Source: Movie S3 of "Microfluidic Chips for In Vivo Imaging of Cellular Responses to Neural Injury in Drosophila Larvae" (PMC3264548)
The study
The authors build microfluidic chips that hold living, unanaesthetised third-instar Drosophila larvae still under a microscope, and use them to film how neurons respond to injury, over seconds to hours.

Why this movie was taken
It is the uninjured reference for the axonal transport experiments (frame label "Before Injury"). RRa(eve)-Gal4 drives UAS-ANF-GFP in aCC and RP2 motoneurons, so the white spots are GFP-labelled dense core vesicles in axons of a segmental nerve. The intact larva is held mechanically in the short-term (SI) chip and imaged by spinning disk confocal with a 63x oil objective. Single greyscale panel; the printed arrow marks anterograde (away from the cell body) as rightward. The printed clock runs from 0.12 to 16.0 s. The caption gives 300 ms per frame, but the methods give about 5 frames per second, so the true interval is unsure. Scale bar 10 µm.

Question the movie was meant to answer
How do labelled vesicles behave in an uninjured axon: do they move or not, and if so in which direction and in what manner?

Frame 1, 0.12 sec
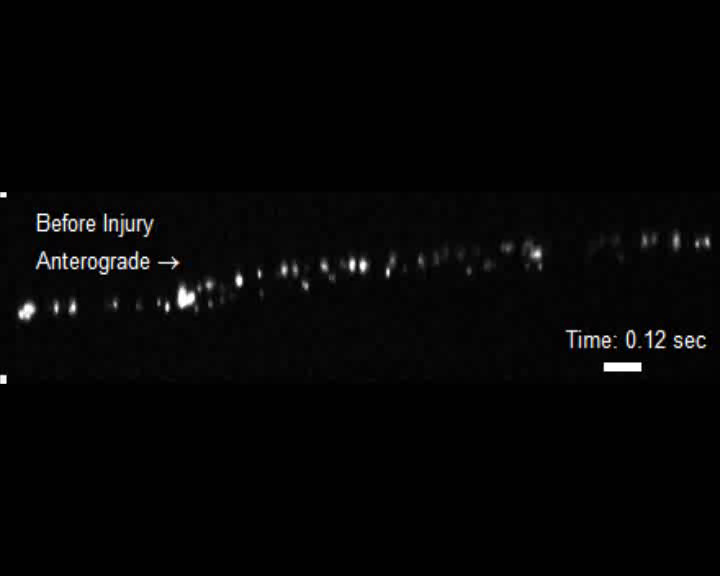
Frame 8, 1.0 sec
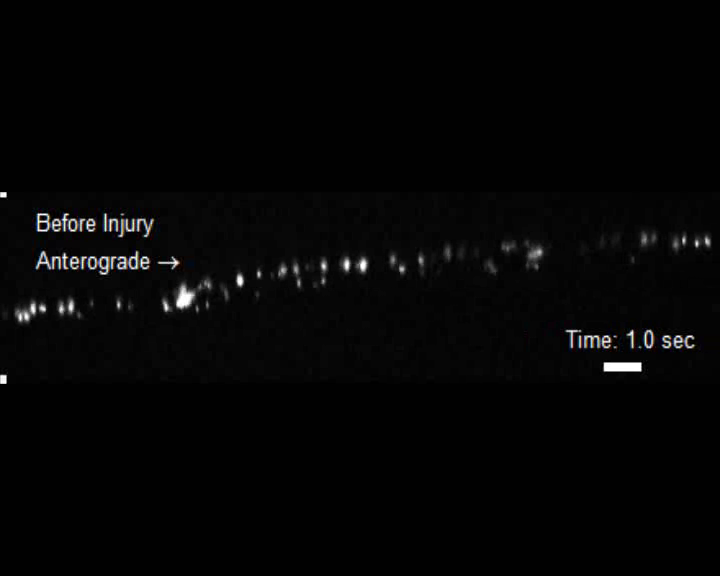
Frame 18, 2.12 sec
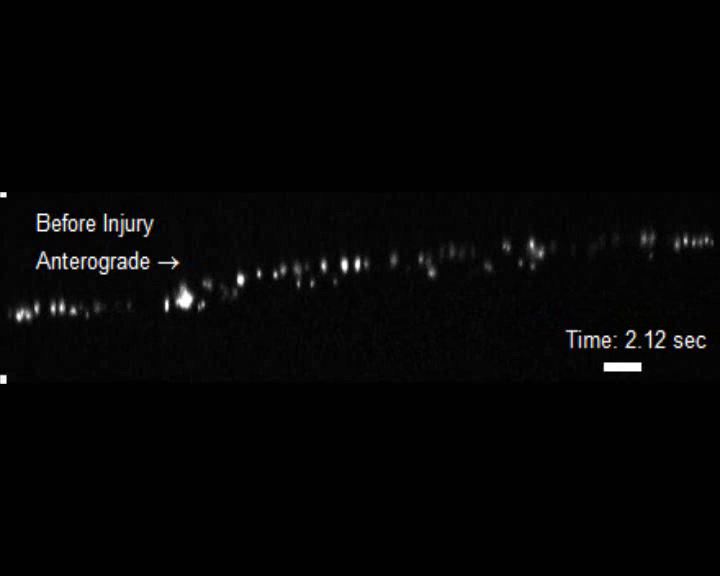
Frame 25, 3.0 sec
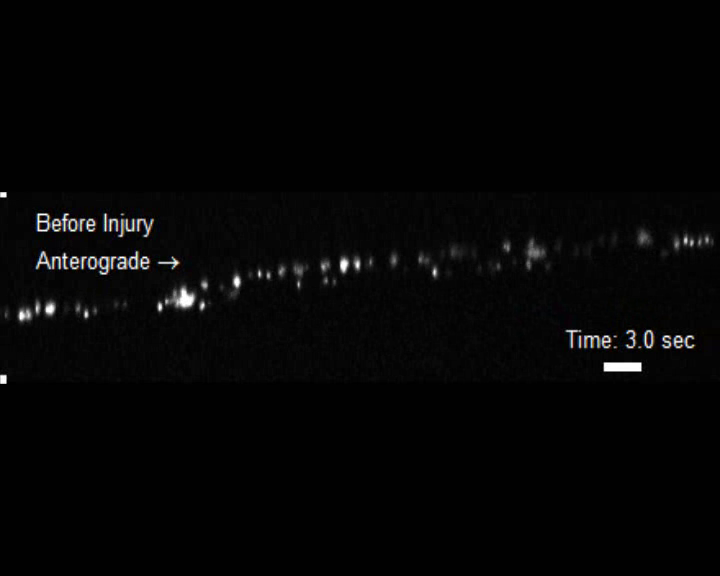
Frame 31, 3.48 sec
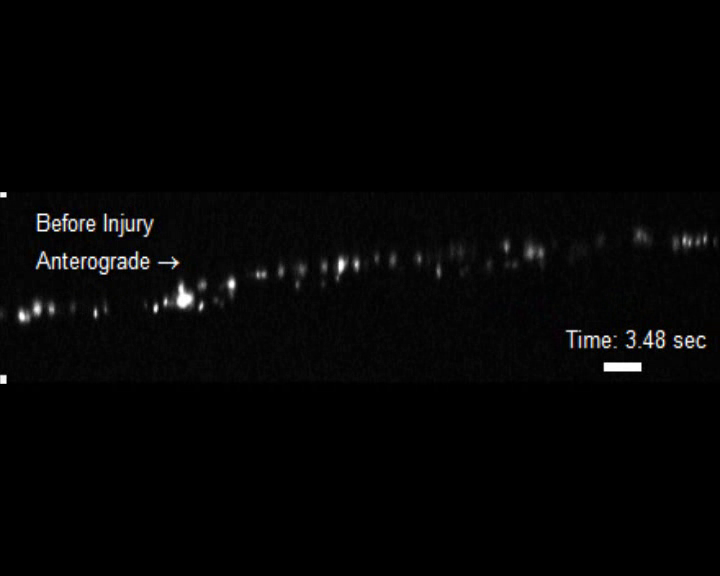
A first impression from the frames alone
The persistent cluster sits where the nerve bends and where one visible lane becomes two. Seen: on the cell-body side of the cluster the puncta lie in essentially one straight file. On the distal side they form an upper and a lower file a few micrometres apart, and the row turns upward at the same place. The cluster keeps this position throughout and alternates between flattened along the nerve and extended across it (for example frames 42, 46-50, 53-57, 61). The notes do not connect the cluster with this geometry. Inference: it may be a crossing or separation point of the aCC and RP2 axons seen in overlap, an axonal branch or swelling, or a bend imposed by the chip that slows vesicles. Its across-nerve extensions could be vesicles changing tracks there.

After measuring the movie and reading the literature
Vesicle cluster sits on one of two axons
In this one nerve the bright vesicle cluster is not where one track first becomes two: two tracks are already visible on its cell-body side, and the cluster appears to belong to just one of them.

Three things could not be tested: no membrane is labelled, the two axons are not labelled separately, and no tracked vesicle crosses the cluster (0 tracks). What follows concerns one nerve in one movie.

The question was whether the brightest vesicle cluster marks the place where one axon track becomes two, perhaps a crossing, branch or bend that slows vesicles.

The cluster is real and stationary over the 84 distinct frames, and two tracks are plain on its distal side. The premise of a single file on the cell-body side fails. Where two vesicles lie close together along the nerve there, 34 of 95 pairs are clearly apart across it; in three single-file stretches of the same nerve the counts are 0 of 12, 0 of 46 and 1 of 13. Of 14 moving vesicles tracked there, 13 keep to one lane. The evidence is uneven: after detrending, five of eight stretches favour two lanes by both fits and two do not resolve them, and a stationary spot further left can mimic two lanes. One wider control, reaching the edge of the split, gave 4 of 15.

The geometry also fits poorly. The lower track has the same height before and after the cluster, while the upper track climbs 17 pixels. Elsewhere the tracks converge and separate again. Two axons running side by side would give this, and the driver labels two motoneurons. Brightness along the upper track does not follow slope or curvature, although added test accumulations at steep sites are detected. That argues against a general bend effect, not against trapping at this single turn.

The across-nerve extensions are not frame jitter. They usually peak at one x and point upward, away from the lower track, so lane switching is unlikely. However, one of four other bright sites also has a top-heavy outline, and peaking at a fixed x is not unusual. A side pocket is therefore only a possibility.

My best reading, about 70% likely, is a vesicle accumulation in one of two neighbouring axons, perhaps at a varicosity. The first part rests on what is seen; the varicosity, the axon identities and the cause of holding are inferred. The source paper, which reports densities and kymographs, does not discuss it in the parts I saw. Varicosities in larval nerve axons are already described, as is local build-up of stationary cargo. The finding is ordinary.

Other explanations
1. Crossing at the cluster (12%). Against: lanes are separate before it, and a lower lane lies at the same height on both sides. Not excluded: an exchange hidden in the saturated core, since no track was followed through.
2. Branch point or stub on one axon (10%). For: upper entry, upper exit and an upward extension. Against: nothing is seen continuing beyond the extension, and similar asymmetry occurs at one of 4 comparison sites.
3. Bend that traps vesicles (8%). Persistent brightness on the upper lane does not follow slope (rho 0.06, p 0.29) or curvature (rho 0.11, p 0.15). Positive control: added accumulations at 3 or 8 steep sites were detected (p 0.034, p<0.001), so a general link would show, but a trap at this one bend is not excluded, because the upper lane does turn here.
4. Vesicles switching lanes cause the extensions. Against: they point upward, away from the lower lane. No switch was observed or excluded inside the core.
5. Jitter: not supported. Saturation limits shape detail inside the core.

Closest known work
Nearest: PMC12121464 (opened, passages): larval abdominal nerves with varicosities recurring along single axons, also in live larvae, and 2-3 µm long in longitudinal sections; 27E09-Gal4 labels two motor axons per nerve. Same: nerve type and swellings away from synapses. Differs: no vesicle imaging in the passages read. Left as new: only an example of a persistent vesicle accumulation, possibly at such a swelling, beside a neighbouring axon.
PMC12772503 (opened, passages): dense core vesicle kymographs in larval motor axons, static vesicles counted, focal accumulations after kinesin-1 depletion. Differs: no lane geometry in the passages read.
PMC6823667 (opened, passages): review; stationary cargo and actin-rich regions build up stalled cargo, which can act as a reservoir in healthy neurons. Differs: no nerve geometry.
PMC8785443, PMC9406316 (abstracts only): compression or uneven mechanical contact and axonal varicosities.

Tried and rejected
First two-Gaussian lane fit was contaminated by printed text; redone without text rows and with detrending and control stretches. Detrending weakened x 72 and left x 96 and 132 unresolved. Upper/lower kymographs overlap proximally and were not used to assign lanes there. Bend against brightness: no link, with injected positive control. Cluster height against blur: none. Spur against left arm r=-0.02; against right arm r=-0.30, p=0.005 uncorrected and autocorrelated, not relied on. Spur against 4 other bright sites: less distinctive than first thought. Automated tracks inside the saturated cluster jump between peaks and were ignored.

